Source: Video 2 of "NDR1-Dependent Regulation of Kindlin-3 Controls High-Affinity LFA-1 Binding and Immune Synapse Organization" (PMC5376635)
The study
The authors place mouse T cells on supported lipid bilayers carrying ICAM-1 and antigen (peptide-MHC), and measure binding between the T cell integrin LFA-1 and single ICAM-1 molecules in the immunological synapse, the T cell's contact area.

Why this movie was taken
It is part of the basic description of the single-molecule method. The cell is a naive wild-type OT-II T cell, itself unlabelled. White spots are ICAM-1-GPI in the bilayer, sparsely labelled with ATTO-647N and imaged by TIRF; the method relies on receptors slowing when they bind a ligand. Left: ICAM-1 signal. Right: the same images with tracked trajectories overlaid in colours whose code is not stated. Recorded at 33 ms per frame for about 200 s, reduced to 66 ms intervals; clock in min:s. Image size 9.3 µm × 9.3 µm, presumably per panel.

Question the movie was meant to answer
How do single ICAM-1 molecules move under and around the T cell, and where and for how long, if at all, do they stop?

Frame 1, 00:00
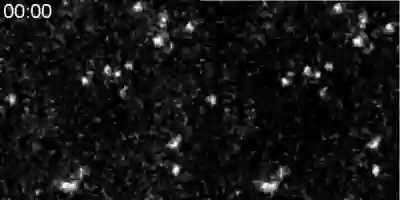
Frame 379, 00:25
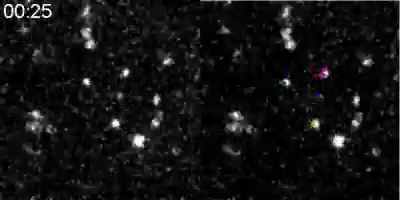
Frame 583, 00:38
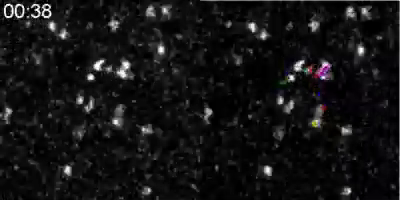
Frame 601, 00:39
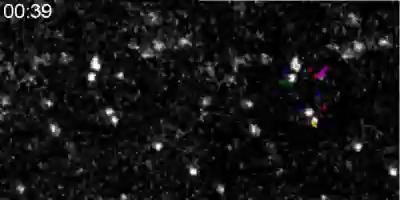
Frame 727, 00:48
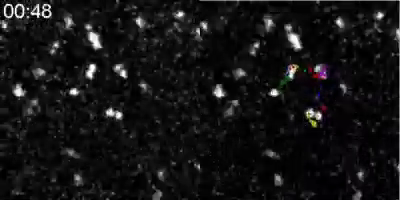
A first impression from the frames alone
The ring's centre is nearly empty of passing ICAM-1 as well as bound ICAM-1, from the first minute. Seen: tracks build a ring around a nearly trackless hole, and even short-lived, wandering ICAM-1 hardly ever appears in the hole (by my earlier estimate roughly tenfold less than in equal areas outside). Established: mature synapses surround central T cell receptors with LFA-1/ICAM-1, and small adhesion rings around receptor microclusters have been described. Inference: a lack of active LFA-1 would stop binding but not passage, so something seems to keep the ligand itself out, such as a tight or crowded receptor contact. It is present before a large mature pattern need have formed, and it acts on single, probably unbound molecules.

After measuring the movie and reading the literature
Passing adhesion ligands avoid one T-cell contact's centre
Under one T cell, bright single ICAM-1 molecules, including ones only passing through, appear about ten times less often in a roughly 1 µm central spot (probably the central T-cell-receptor cluster) than in equal areas further out, but this strong loss was not reproduced clearly in the paper's other movies.

What could not be tested comes first. This movie has no antigen, receptor or membrane-spacing channel and no recording before the cell landed, so the cause of the empty centre is untested. A strong repeat was looked for and not found: 0 of 3 testable movies show a tenfold loss.

In this one cell the observation holds. Bright spots, linked or not, number 0.2-0.5 per 10^4 pixel-frames within 0.55 µm of the centre against 3.6-4.5 far outside. Passing molecules, those with no partner in neighbouring frames, fall from about 3 to about 0.3. In equal discs, 5 were seen for 59 expected, ratio 0.085; with the disc placed by the tracks alone it is 8 for 60, ratio 0.13, interval 0.05-0.23. No other disc beyond 1.6 µm is as empty, and the deficit is the same early and late, so bleaching is not the cause. Real passing spots transplanted into the hole were recovered 91% of the time, as elsewhere. Against this, the ratio rises to 0.57 and 0.86 at low thresholds. That dim class is mostly noise by comparison with bright-free discs, but a blurred, fast population in the hole cannot be ruled out.

The first reader's inference is half right. Missing LFA-1 activity would stop arrest, not passage, so free ligand seems to be kept out. Nothing supports an early structure: the hole is there from frame 1 and time since landing is not given. The paper's wild-type examples show such gaps filled by antigen, the cSMAC; that this hole is the cSMAC is my inference. Narrow spacing, crowding, vesicles or a fence remain open.

Elsewhere, Video 3 shows no loss at either rule-based centre, only at one picked after looking. Video 4, a naive cell, shows about a twofold loss inside the Rap1-GTP hole at high threshold, which some far discs match. Video 6 is too slow and sparse.

The paper says arrested ICAM-1 is exclusively outside the cSMAC. Free ICAM-1 is only plotted, in Fig S1F: one wild-type cell has a near-empty patch and two LFA-1-deficient cells have none that is clear. Those cells may lack a cSMAC. Bulk exclusion of unbound ICAM-1 from short-ligand contacts is known and attributed to size (PMC3150282). What is left as new is one single-molecule estimate. The deciding test is loose tracking with antigen labelled and inert short and tall probes, in wild-type and LFA-1-deficient cells.

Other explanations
1. Detection artefact: masking by the ring, compression, linking. Against: unlinked detections show it, two detectors agree, 91% recovery. For: effect shrinks at low thresholds, so molecules that are dimmer or more blurred in the centre could be missed. About 12%.
2. Local bilayer defect present before landing. For: this field is never seen without the cell; Video 1 is another field. Against: ring and hole coincide, and mobile pMHC fills such gaps in other cells. Untested here; about 6%.
3. Only LFA-1 activity is missing in the centre. Against: removes stops, not passage. About 5% as the whole story.
4. Physical blockage by TCR-bearing vesicles or dense pMHC-TCR rather than narrow spacing. Fits equally; untested; about 25%.
5. LFA-1/actin ring acting as a fence. For: in S1F the LFA-1-deficient cells (1 αL-/-, 1 β2-/-) have loose tracks across the dark contact with no clear hole. But they may lack a cSMAC, and n = 1 each. About 10%.
6. Early micro-adhesion ring round a TCR microcluster. Against: those are transient and vanish before cSMAC formation (review PMC4923147); this one lasts 200 s. About 3%.

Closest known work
Nearest: PMC3150282 (opened, passages): unbound ICAM-1 is depleted from short-ligand contacts (CD2-CD58 on bilayers, KIR-HLA in NK synapses), explained by molecular size. Same: unbound ICAM-1 excluded from a contact. Differs: bulk fluorescence, no LFA-1 enrichment of ICAM-1, not a TCR-pMHC cSMAC. Left as new: a single-molecule estimate (about tenfold) for passing ICAM-1 in the probable cSMAC of one naive T cell.
PMC5376635 (source, opened): reports exclusion of arrested ICAM-1; free ICAM-1 only plotted, in S1F.
PMC4248232 (opened, passages): NK synapses exclude soluble dextrans by size, F-actin dependent. Differs: soluble probes, whole contact.
PMC8587899 (opened, passages): TCR-bilayer distance averages 18 nm when activating; a central patch can be raised about 100 nm. Differs: maps TCR, not ICAM-1.
PMC4923147 (opened, passages): review of transient adhesion rings around TCR microclusters. Differs: early and short-lived.

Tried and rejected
A difference-of-Gaussians detector can suppress detections beside bright spots, so I repeated with plain smoothing and transplants. Low-threshold detections rejected as mostly noise after matching with bright-free discs, though this is not proof. The apparent loss in Video 3 rejected as a repeat: it appears only at a centre chosen after looking, and two rule-based centres show none. Video 6 rejected as a repeat: its 10 s interval and low counts say little about passing molecules. Video 1 rejected as control for compression. Frame-to-frame tracking of free molecules not possible with every 5th frame. Searches found no report of single free ICAM-1 in the cSMAC; they cover titles and abstracts only.

